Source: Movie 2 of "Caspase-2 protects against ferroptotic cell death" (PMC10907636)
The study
The authors remove caspase-2 from cultured human cancer cells carrying mutant p53, treat them with drugs that induce ferroptosis (an iron- and lipid-peroxide-dependent, non-apoptotic cell death), and test whether caspase-2 has a role in the response.

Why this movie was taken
It is the knockout half of a pair; Movie 1 shows control cells expressing Cas9 only. The cells are H1299 lung cancer cells expressing p53 R273H, with CASP2 knocked out by CRISPR/Cas9, treated with erastin (2 µM in the methods), a ferroptosis inducer. Single panel, transmitted-light (bright-field) greyscale, 20x; no fluorescent marker is visible in the frames supplied, and the legend lists propidium iodide only for Movies 3 and 4. Scale bar 50 µm. The legend states 18 h of imaging with one frame per 10 min; the printed clock appears to run from about 3 h 18 min to 10 h 38 min. The file has 363 frames, more than this interval would give over that span, so time should be read from the clock.

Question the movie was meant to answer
How do the appearance and survival of caspase-2 knockout cells behave over time in erastin, for comparison with control cells?

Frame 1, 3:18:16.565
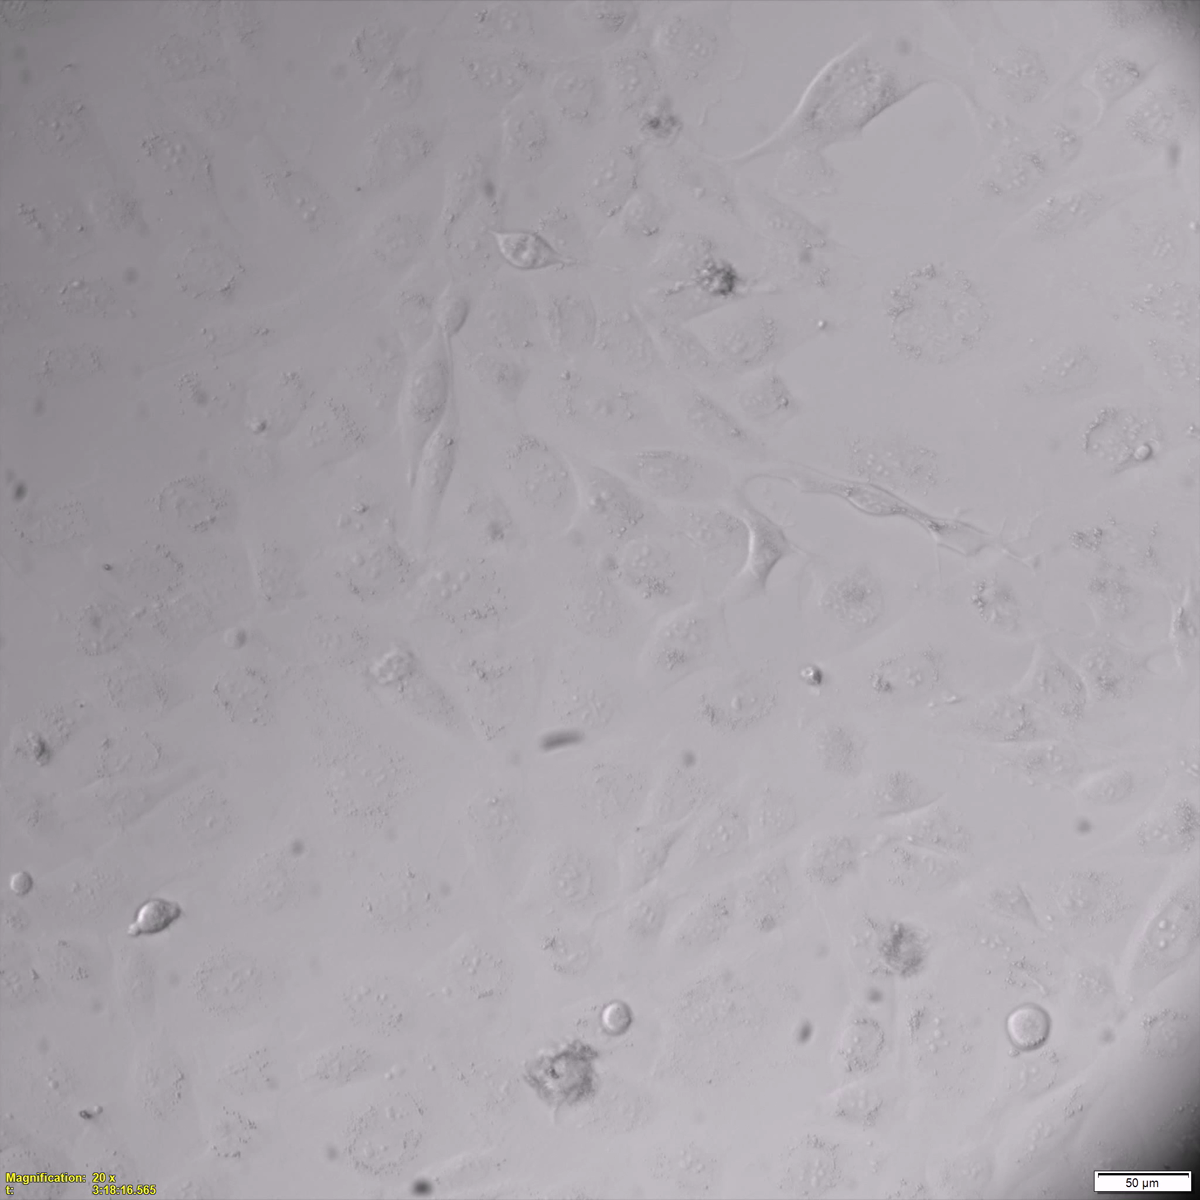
These are H1299 lung cancer cells, a nearly confluent sheet in which each cell grips the substrate and spreads thin. Cells like these normally import cystine through the xCT antiporter to make glutathione, which GPX4 uses to detoxify lipid peroxides in their membranes. Erastin blocks that import; as glutathione runs down, iron-driven peroxidation can spread until the plasma membrane fails. Mutant p53 is known from other work to lower xCT expression, so these cells may start with a thin reserve. Caspase-2 has been deleted, and the experiment asks whether its loss changes how long they withstand the drug.

At 3 h 18 min on the clock (its relation to drug addition is not stated), most cells still look intact: they lie flat, with granules, probably mitochondria, vesicles and lipid droplets, gathered around smooth nuclei, some with visible nucleoli. A few are spindle-shaped with long, attached processes. Only a handful are round and refractile, and a single frame cannot tell mitosis from detachment or early death. The few dark, ragged clumps are probably cells already dead or debris. Widespread ballooning is absent, so any glutathione loss has not yet become visible mass membrane failure.

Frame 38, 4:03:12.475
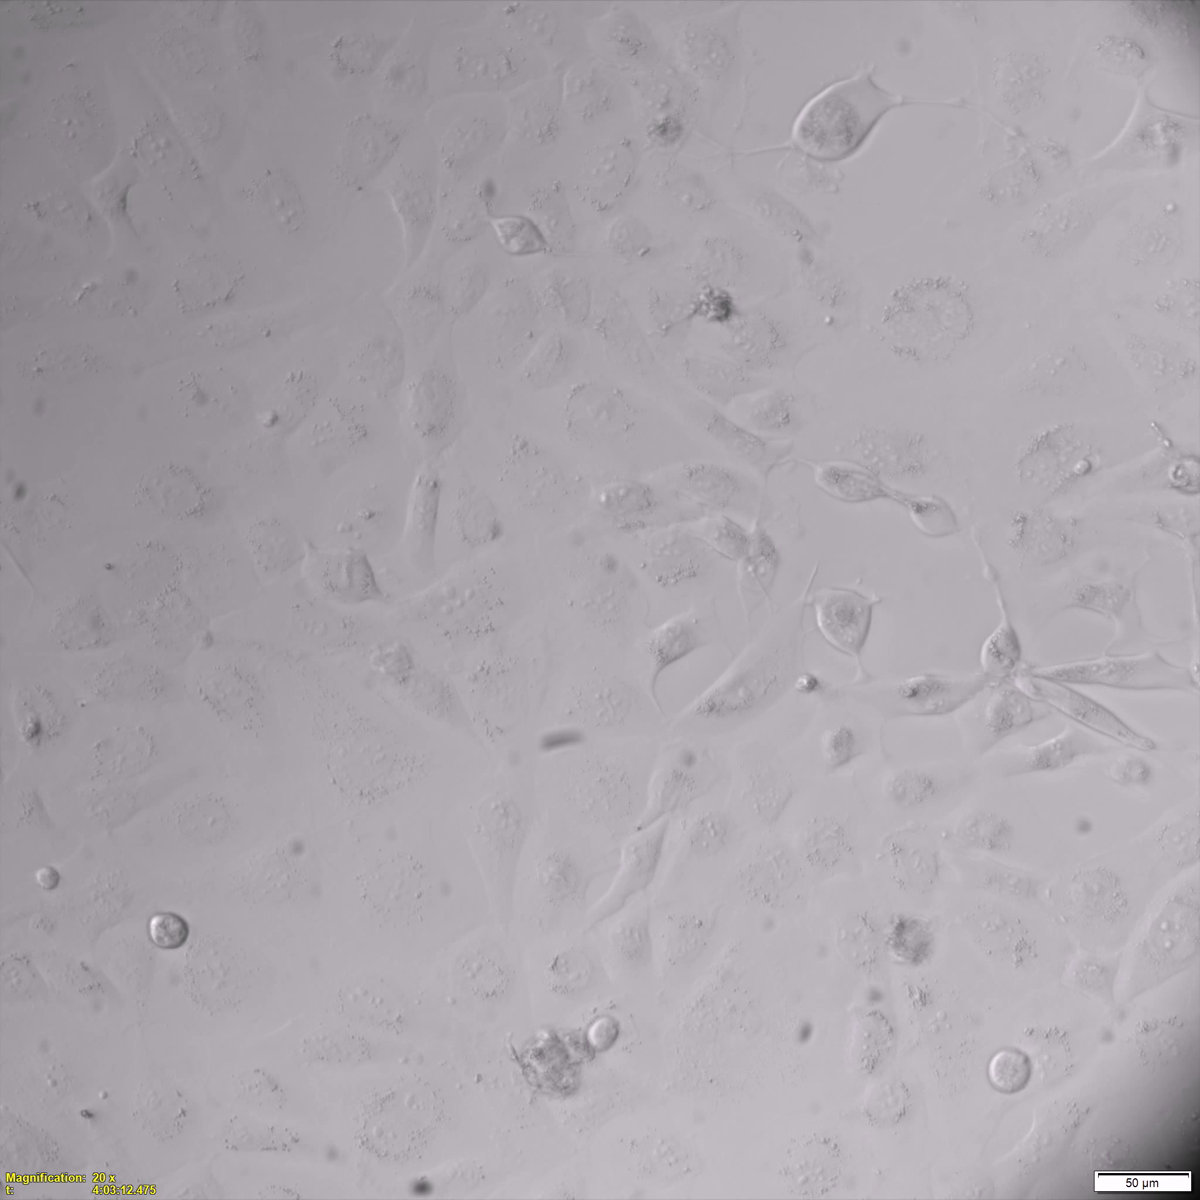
A patch of neighbouring cells is losing its grip on the substrate and contracting, while most of the sheet stays spread. Right of centre, flat cells draw into teardrops and spindles, opening bare gaps. The change is clearest over the second half of the 45 minutes and involves several adjoining cells in succession. An already elongated cell near the top shortens more gradually into a rounded body.

Thin tethers still anchor these cells, probably retraction fibres left as adhesions release and actomyosin pulls the body inward. Several separate cells keeping such tethers fits shape collapse under stress better than mitotic rounding. Their outlines stay sharp and their granular contents dense, with no obvious ballooning, so this could be a stage before membrane rupture, though bright-field cannot show lipid peroxidation or prove commitment to death.

The clustering might reflect a spreading death signal, as reported for ferroptosis elsewhere, or simply neighbours giving way as tension shifts. Caspase-2 loss has not prevented this retraction; its effect on timing needs the control.

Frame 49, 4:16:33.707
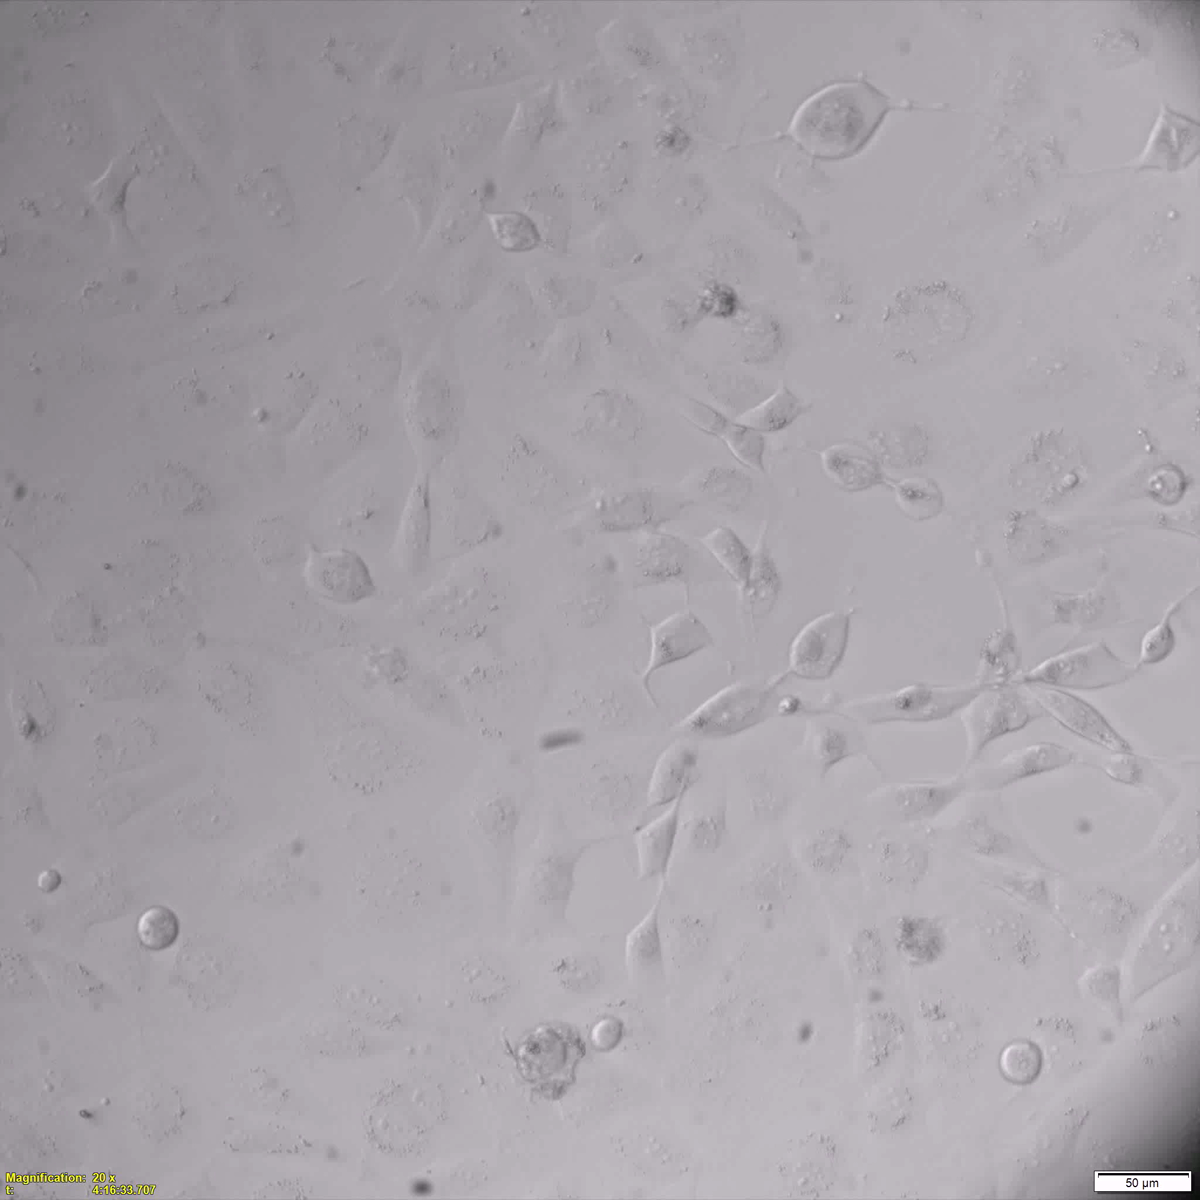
Retraction is spreading through the sheet, and one cell may now have passed from shape collapse to membrane failure. The rounded cell at the hub of the tethered cluster stays sharp and refractile for most of these 13 minutes. In the last few minutes it abruptly becomes a low-contrast, granular remnant with small vesicles. So sudden a loss of refractility fits plasma membrane rupture and leakage of cytosol, probably the outcome of unchecked lipid peroxidation, though without a dye, lysis remains an inference.

Around it, flat cells along the patch's edge shorten into spindles and lemon shapes, and bare gaps widen. A long neighbour beyond the hub snaps back into a bead on its tether within minutes, probably as its adhesions give way. Cells well away from the patch also round up, so propagation or released tension between touching neighbours cannot explain every case; individual cells probably also reach their limits independently. Much of the sheet remains spread, so caspase-2-deficient cells differ widely in timing.

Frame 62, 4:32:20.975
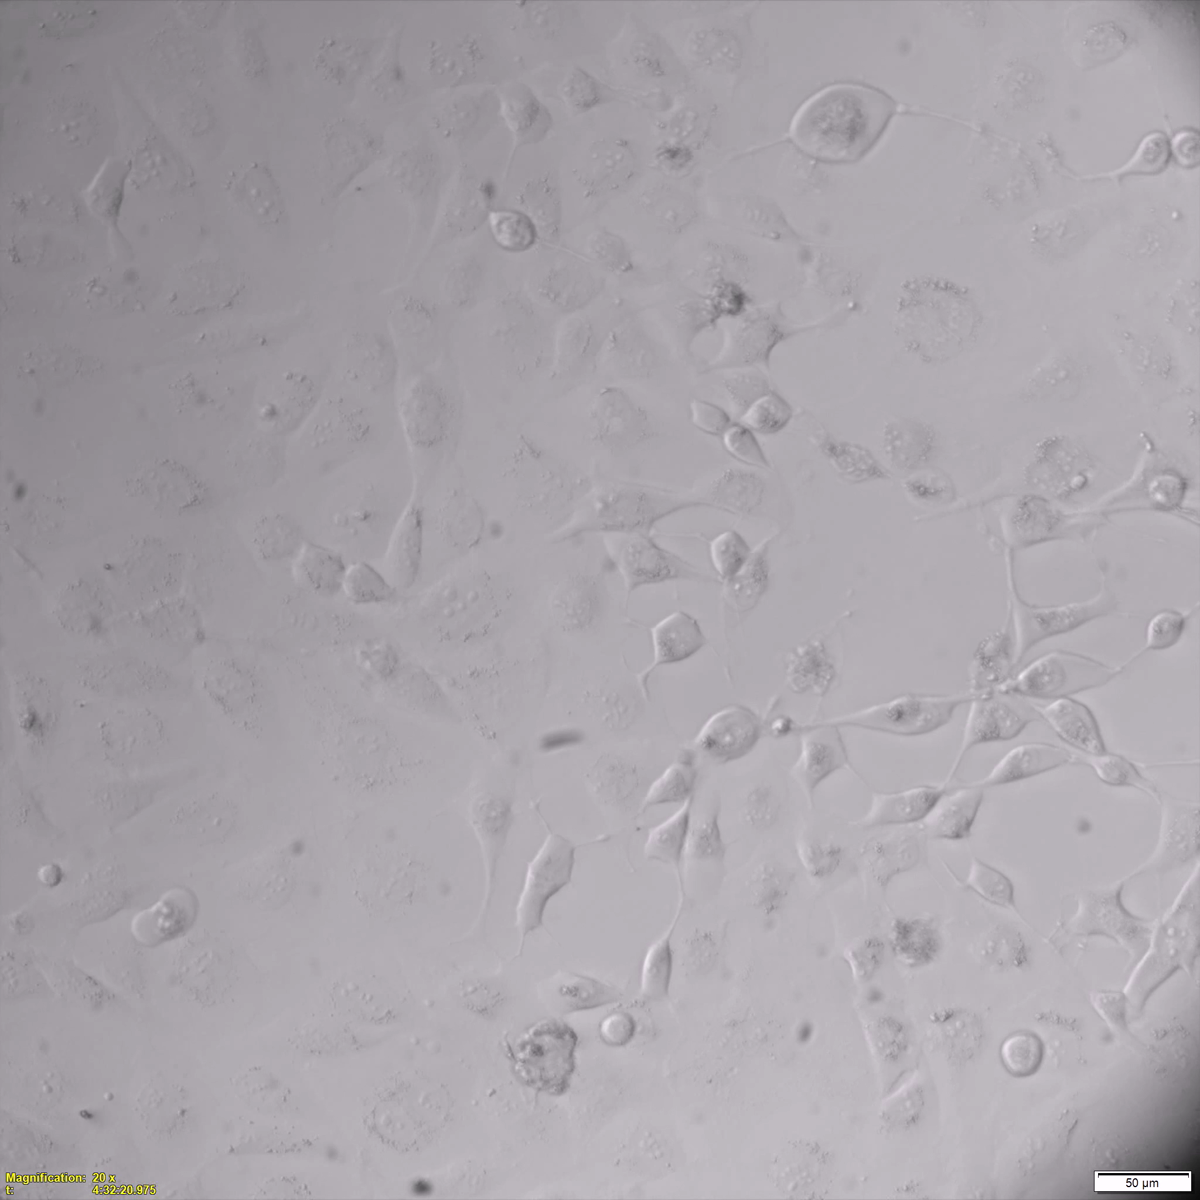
Collapsed cells are now rupturing, which supports the earlier guess that the tethered, sharp-edged shape precedes membrane failure. A teardrop cell beside the chain keeps its smooth outline at first, then within a few minutes loses refractility and shrinks to a granular remnant, its fibres still attached. That speed suggests that its plasma membrane has stopped holding ions and cytosol, as expected once lipid peroxidation overwhelms repair. Higher up, two linked cells become grainy almost together, either because damage passes between them or because they share a similar antioxidant reserve.

The oval cell next to the ruptured teardrop rounds up over the same minutes but stays intact, so contact with a dying neighbour does not cause immediate lysis. Flat cells around the gaps keep retracting into spindles. In the lower left, a round, detached-looking cell becomes two-lobed, either a swelling bleb or a late division. Without caspase-2, these cells still progress from collapse to apparent lysis.

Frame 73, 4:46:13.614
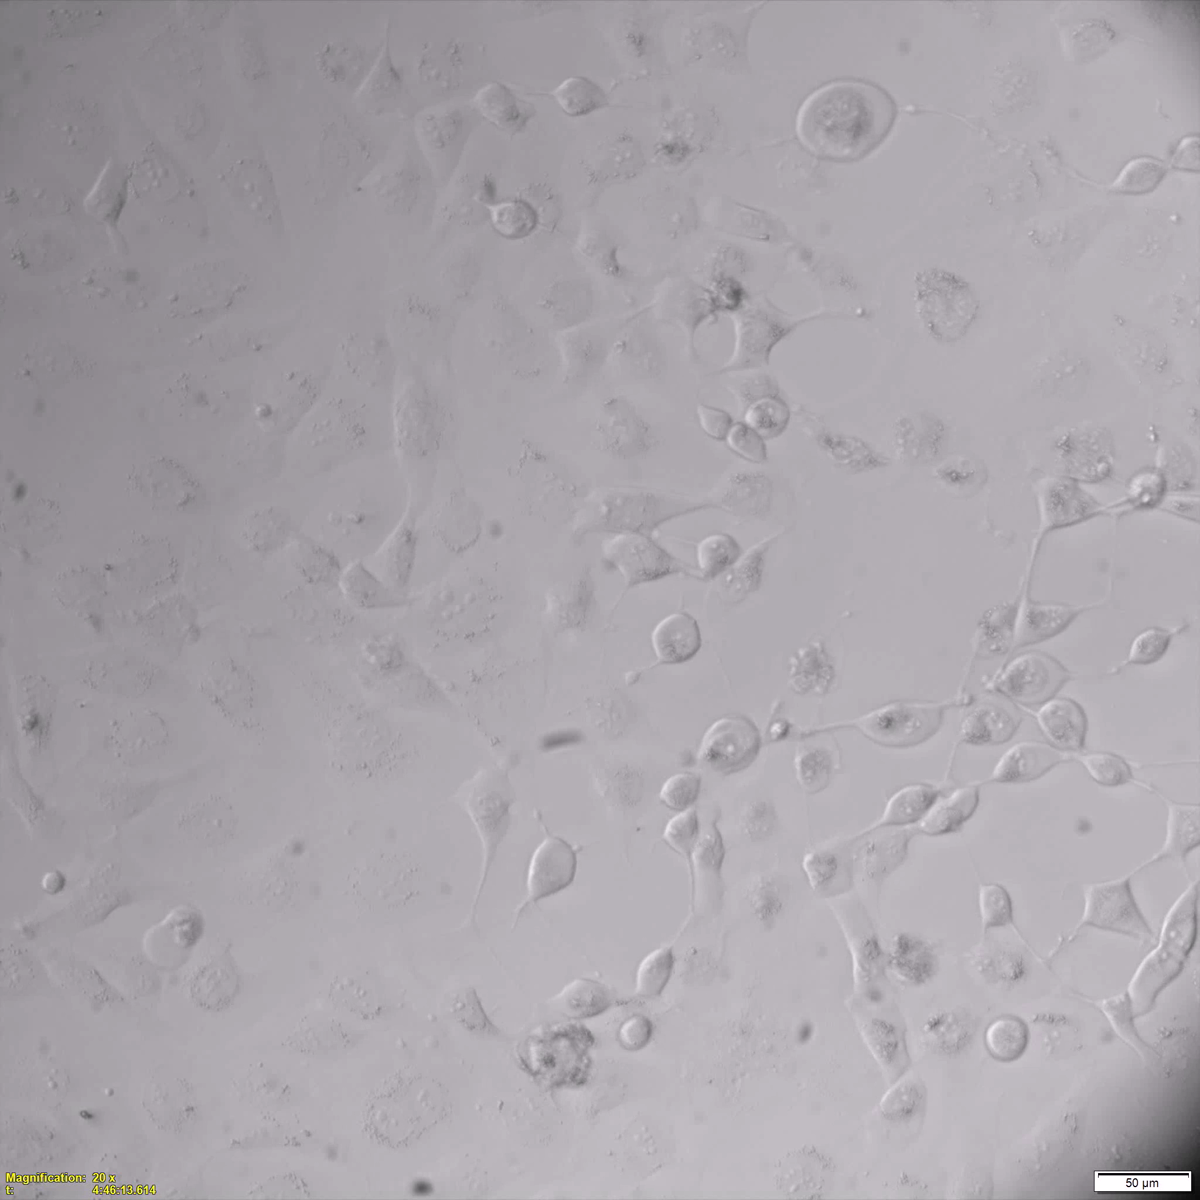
The collapsed cells are passing from tension-drawn shapes to rounded, possibly swollen ones, while few new ruptures are evident. Along the tethered chain, spindles gradually fill out into lemons and ovals with smooth, bulging outlines, and the angular cell left of the hub becomes nearly spherical, its tether shortening to a small bulb. Remaining adhesions are probably giving way, so cortical tension rounds each body. Water entry through a damaged membrane could add to the bulge, but bright-field cannot separate true swelling from rounding.

The oval cell beside the earlier ruptured teardrop still keeps its outline, so rounded cells can hold together for at least this long. A kite-shaped cell below the chain contracts into a granular body with a clear margin, possibly a lifting membrane. In the lower left, the two-lobed cell now pairs a pale, clear lobe with a smaller granular body, favouring a bleb over division. Flat cells near the top are also rounding, so collapse without caspase-2 is still recruiting cells outside the main patch.

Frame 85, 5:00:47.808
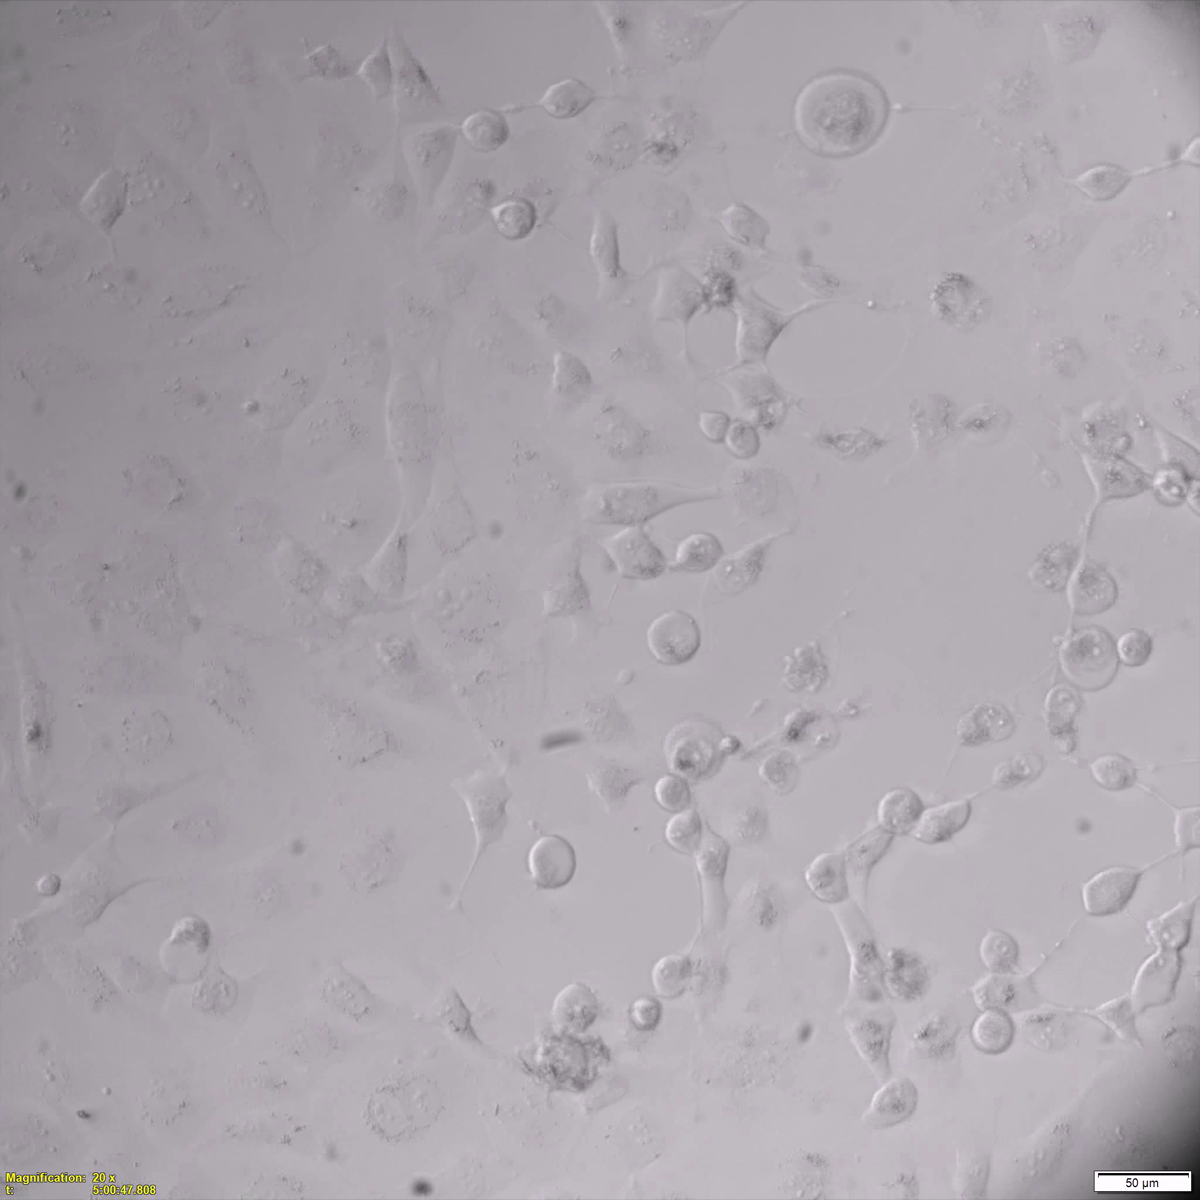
The rounding phase is now giving way to apparent rupture along the tethered chain, so rounding often comes only minutes before membrane failure. A lemon-shaped cell in the chain first loses its points and becomes spherical, then within two or three minutes shrinks to a dull, granular remnant. Its rounded neighbour crumples into an irregular body a few minutes later. That order would suit damage passing between them, but a larger rounded cell close by keeps its outline, so proximity alone does not set the timing.

A cell farther left along the chain loses its far tether first, then its smooth margin, leaving dark granules. To its left, a rounded cell now has a broad, clear periphery around displaced granules, probably water entering through a leaky membrane, which makes true swelling more likely here. Elsewhere, teardrops become spheres as their tethers disappear, and flat cells nearer the top draw in. Caspase-2-deficient cells are therefore still entering collapse while others complete it.

